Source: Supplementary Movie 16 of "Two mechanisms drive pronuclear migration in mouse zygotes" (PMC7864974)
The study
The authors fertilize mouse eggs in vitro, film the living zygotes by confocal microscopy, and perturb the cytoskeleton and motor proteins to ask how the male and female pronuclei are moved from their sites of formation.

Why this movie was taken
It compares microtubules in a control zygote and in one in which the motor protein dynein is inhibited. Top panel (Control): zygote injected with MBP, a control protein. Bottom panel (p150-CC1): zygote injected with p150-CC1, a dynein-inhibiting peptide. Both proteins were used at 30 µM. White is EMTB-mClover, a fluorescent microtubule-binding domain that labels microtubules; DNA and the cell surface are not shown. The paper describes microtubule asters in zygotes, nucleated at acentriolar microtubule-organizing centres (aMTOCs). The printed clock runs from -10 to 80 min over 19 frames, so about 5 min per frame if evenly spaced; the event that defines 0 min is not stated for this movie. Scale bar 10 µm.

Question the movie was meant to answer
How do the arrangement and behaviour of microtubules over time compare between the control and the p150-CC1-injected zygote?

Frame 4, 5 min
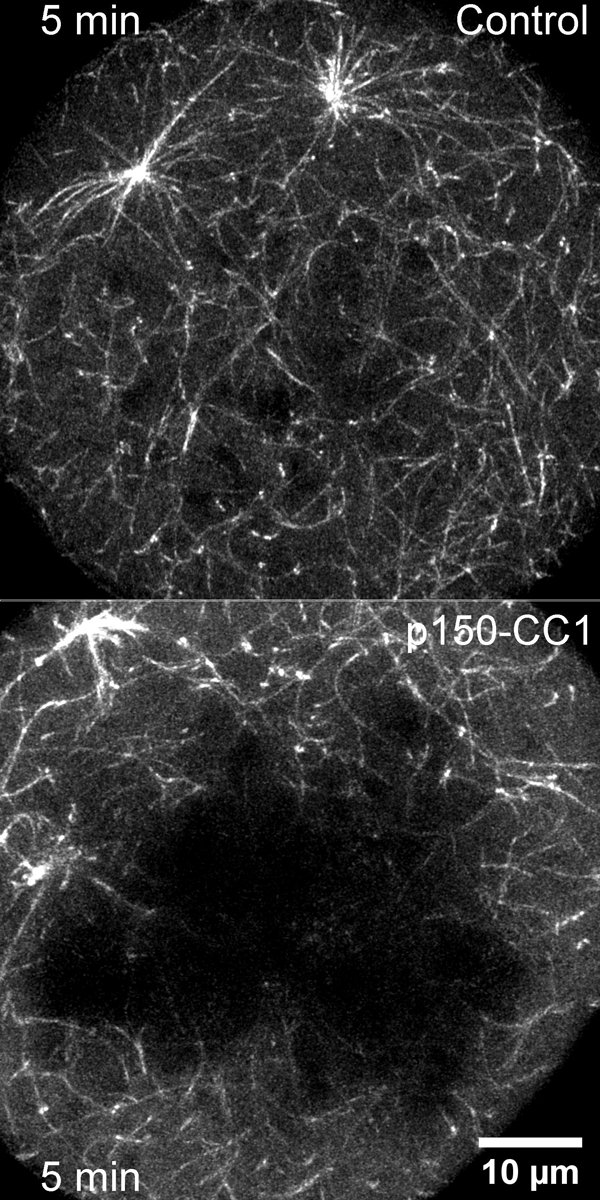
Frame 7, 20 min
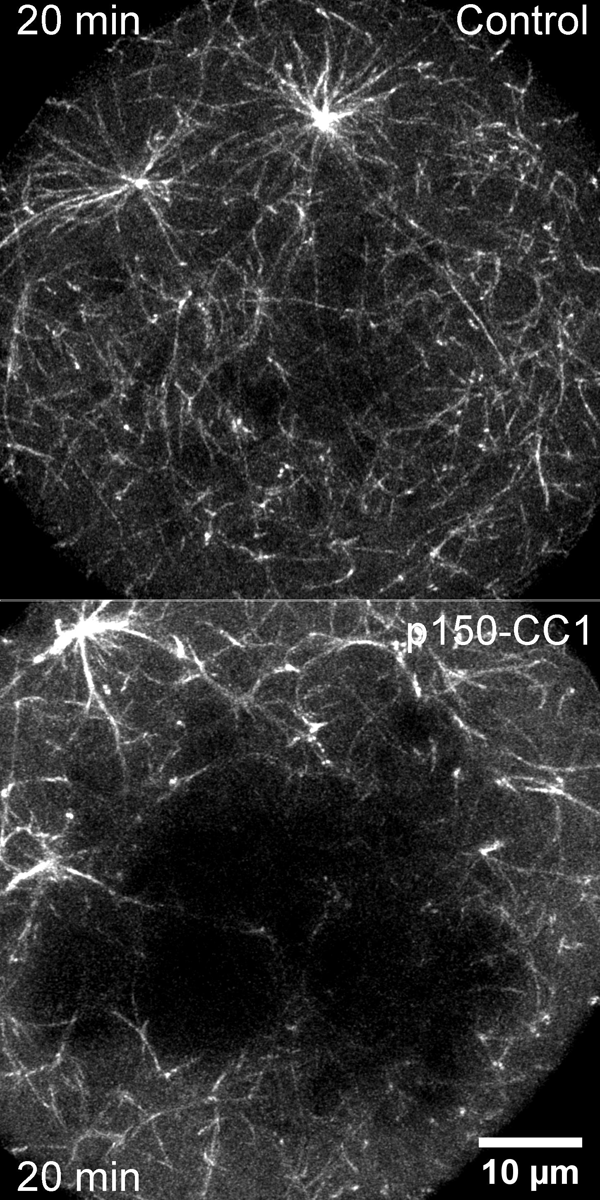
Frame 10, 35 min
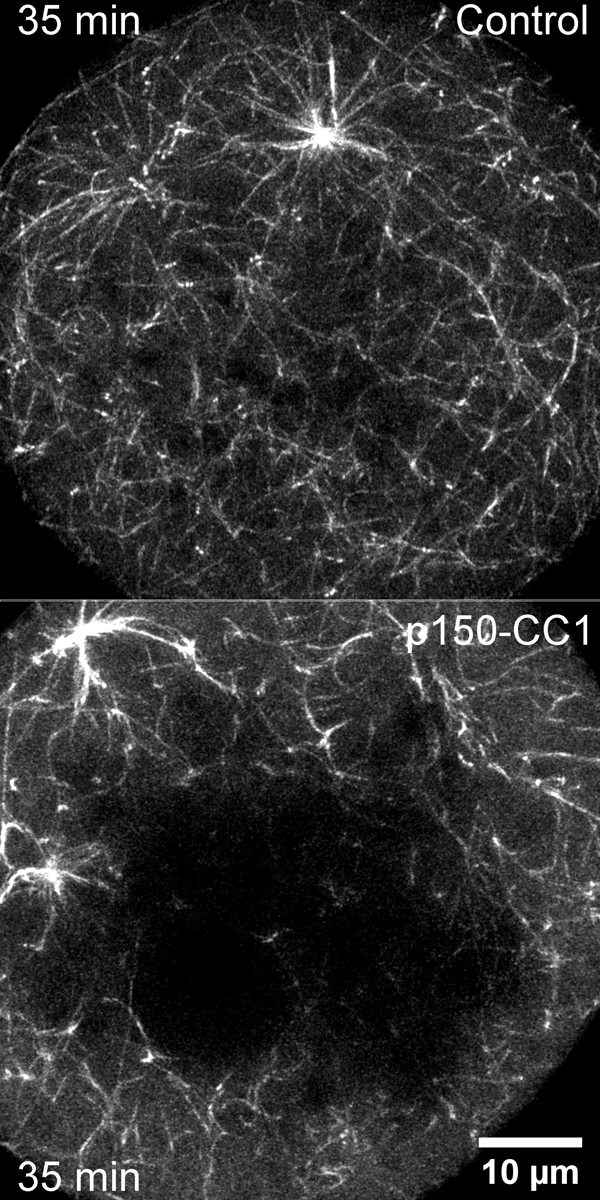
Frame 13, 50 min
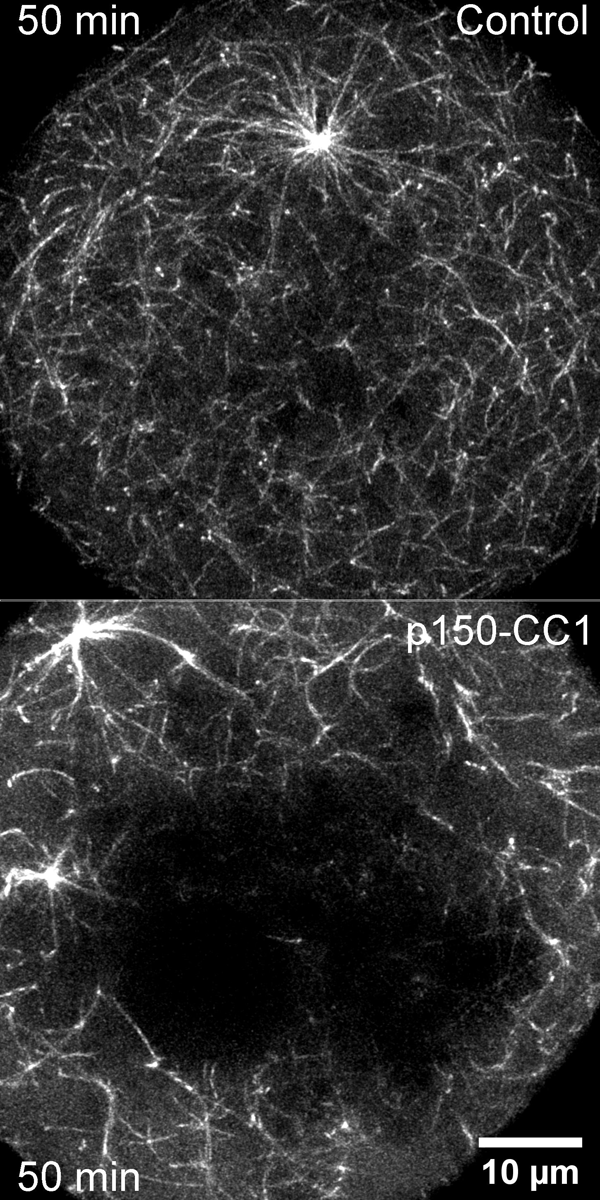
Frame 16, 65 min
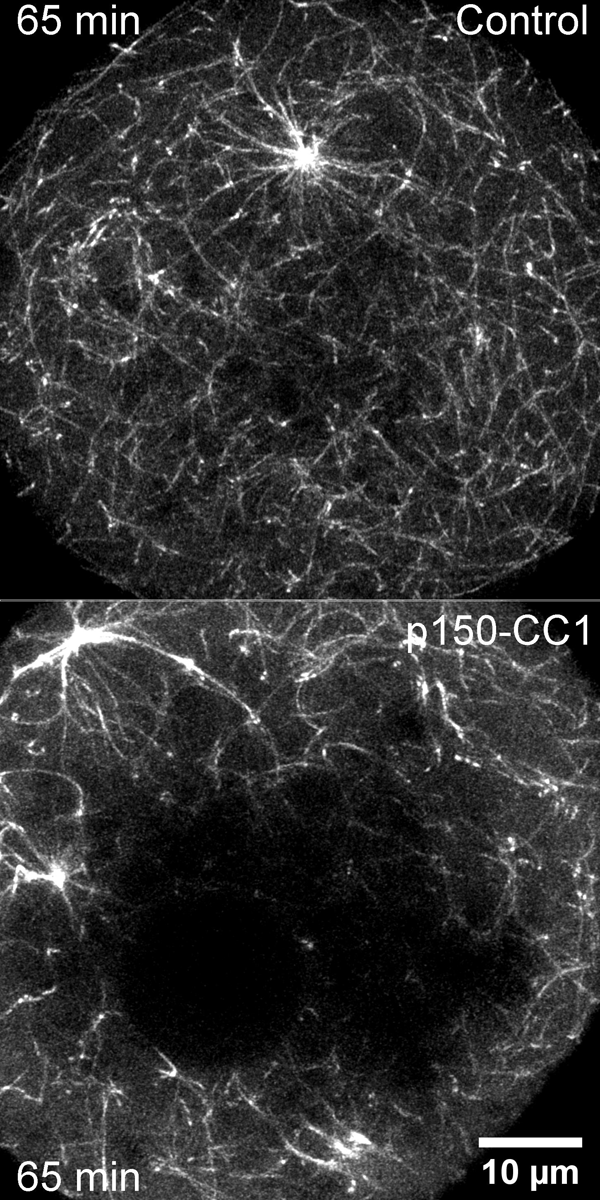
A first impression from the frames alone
One aster takes over as its neighbour's core loosens: possible competition between asters. In the frames, the two control asters start similar in strength. From about 10 min the neighbour's core dims and by 35-45 min it is scattered puncta. Over the same period the other aster becomes brighter, more symmetrical and moves inward, with its fastest stretch at about 0-15 min, when the neighbour begins to dim. Inference: the two could share a limited pool of nucleating or minus-end material. Alternatively, the weakening neighbour could release a mechanical tether that had held the dominant aster back. Opposite movement of the two centres in z would look similar.

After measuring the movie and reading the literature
One aster loosens as its neighbour stays compact
In one normal fertilized mouse egg, one of two star-shaped microtubule arrays loses its compact centre from view over about 40 minutes while its neighbour stays bright and moves inward, but nothing shows that the two compete, and a change of depth within a thin imaged slice could explain it.

The decisive tests for a link between these asters are a full z-stack, an aMTOC marker and ablation. None can be done with this movie. What follows rests on one pair of asters in one control zygote.

Seen: the left aster loses its compact core. Core signal falls from 184 to 104 by 15 min and about 40 by 45 min, with steady background and cell outline. The core frays and gives a small offshoot. Puncta remain, usually more than at random points, and at 40-60 min microtubules still point at the old centre.

Against simple fragmentation: signal within 60 px roughly halves, so material leaves the region or the imaged slice, and the puncta are only sometimes as sharp as elsewhere. Methods state that 3- or 5-min EMTB imaging covered 3 µm; I infer that this applies here. A core just outside that slab would leave a hollow radial array, as at 40 min. Loosening and depth change cannot be separated.

The upper aster stays compact and moves about 9 µm closer to the cell centre. Its brightening is mostly recovery from a dip and begins before its neighbour's main fall, though display saturation hides further growth. Its arms are not clearly more symmetrical.

Competition: the -0.76 correlation comes free with two opposite trends. Frame-to-frame changes correlate at -0.14, with other lags from -0.55 to 0, too few points to exclude weak coupling. Among four control pairs in Movies 14 and 18, none shows sustained exchange, although both movies include a late stretch in which one aster gains while the other is low. 

Tether: the one large step (2.1 µm, 5-10 min) coincides with the neighbour's dimming but goes partly toward it, so release of a pulling link is unlikely. A pushing strut is untested.

Loosening and tightening of an aster is also visible once in Movie 14 and, by eye, once in Movie 19 DMSO: two of four movies opened, at 15-min spacing.

The paper reports inward movement (33 of 47 asters) and its dependence on microtubules and dynein. Figs 7 and 8 do not plot core compactness or neighbour pairs; the supplementary figures were not offered. The nearest opened paper, PMC4501430, shows acentriolar MTOCs decondensing, fragmenting and merging in mouse oocyte meiosis. What might be new is only the same plasticity in interphase zygotes, and that is unproven. I conclude: a real loss of a compact core from view, ordinary centring of its neighbour, and no evidence that one causes the other.

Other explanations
1. Depth change alone, L leaving and D entering a ~3 µm slab (about 30%). For: D's early dip and recovery; hollow L; lost regional signal; D moves 9 µm in the plane, so 2-3 µm in depth is easy. Against: the core visibly splits, and at 45 and 55 min the puncta are as sharp as elsewhere. Cannot be excluded. 
2. Competition for a shared pool (about 8%). For: level correlation -0.76, which two opposite trends give by themselves; frame-to-frame correlations are mostly negative (-0.55, -0.03, -0.14, -0.39, 0.0 for lags -2 to +2), so a weak coupling is not excluded with 18 differences. Late partial opposites elsewhere: in Movie 14, A falls from 177 to 102-124 as C rises from 119 to 147-158; in Movie 18 the upper aster recovers from 128 to 175 while the lower stays at 65-73. Against: D recovers before L's main fall; Movie 14 pairs give Spearman +0.81, +0.23, +0.41; in Movie 18 both first weaken (199 to 128, 153 to 68). Summed core signal falls from 358 to 235-245, but D is saturated, so conservation is not fairly tested. 
3. Release of a pulling tether (about 4%). For: D's one large step coincides with L's first clear dimming. Against: that step goes 1.16 µm toward L, and separation shrinks from 21.2 to 18.4 µm by 35 min. A rigid strut pushing D away is not excluded. 
4. Bleaching, gain or whole-cell drift (under 3%): stable background and outline.

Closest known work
Nearest: PMC4501430 (opened), mouse oocyte MTOCs decondense via PLK1, are stretched by dynein and fragment, and can merge again ('MTOC plasticity'). Same: an acentriolar MTOC loosens into smaller foci. Differs: meiosis, on the nuclear envelope, with a Cep192 marker. What is left as new: possible loosening during interphase in a pronuclear-stage zygote, seen only with a microtubule marker. 
PMC9307276 (opened): interphase acentriolar PCM compacts by dynein or is dispersed by stable minus ends; differs in being cultured RPE1 knockout cells. 
PMC11839165 (opened): theory in which a larger centrosome can outcompete a smaller one; same idea as the first reader's, but centriolar and without aMTOC data. 
PMC5051731 (opened): model of inward MTOC motility and clustering in mouse meiosis; no core competition in the passages found. 
PMC7864974 (source, opened). 
Searches in checks showed no report of one zygotic aster taking over from another; only titles and openings were seen.

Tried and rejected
Level correlation of the two cores rejected as evidence, because two trends give it. Peak tracking of L after 45 min rejected, as it jumps between puncta; a radial-alignment centre was used, with a null that searched fewer and coarser positions, so that comparison is lenient. Summed core signal rejected as a conservation test because D is saturated. Pure redistribution of L's signal tested and not supported. Puncta sharpness gave a mixed answer; few puncta per frame. My earlier '4-6 fold' puncta enrichment is narrowed: it ranges from about 2 to 8 fold at 35-65 min. The p150-CC1 pair gives Spearman -0.20, p = 0.41: the lower aster tightens from 115 to 176 while the upper stays at 160-190; dynein is inhibited, so it is not a clean control. Movie 14 tracks may switch targets late. Movie 17 has no full pair.

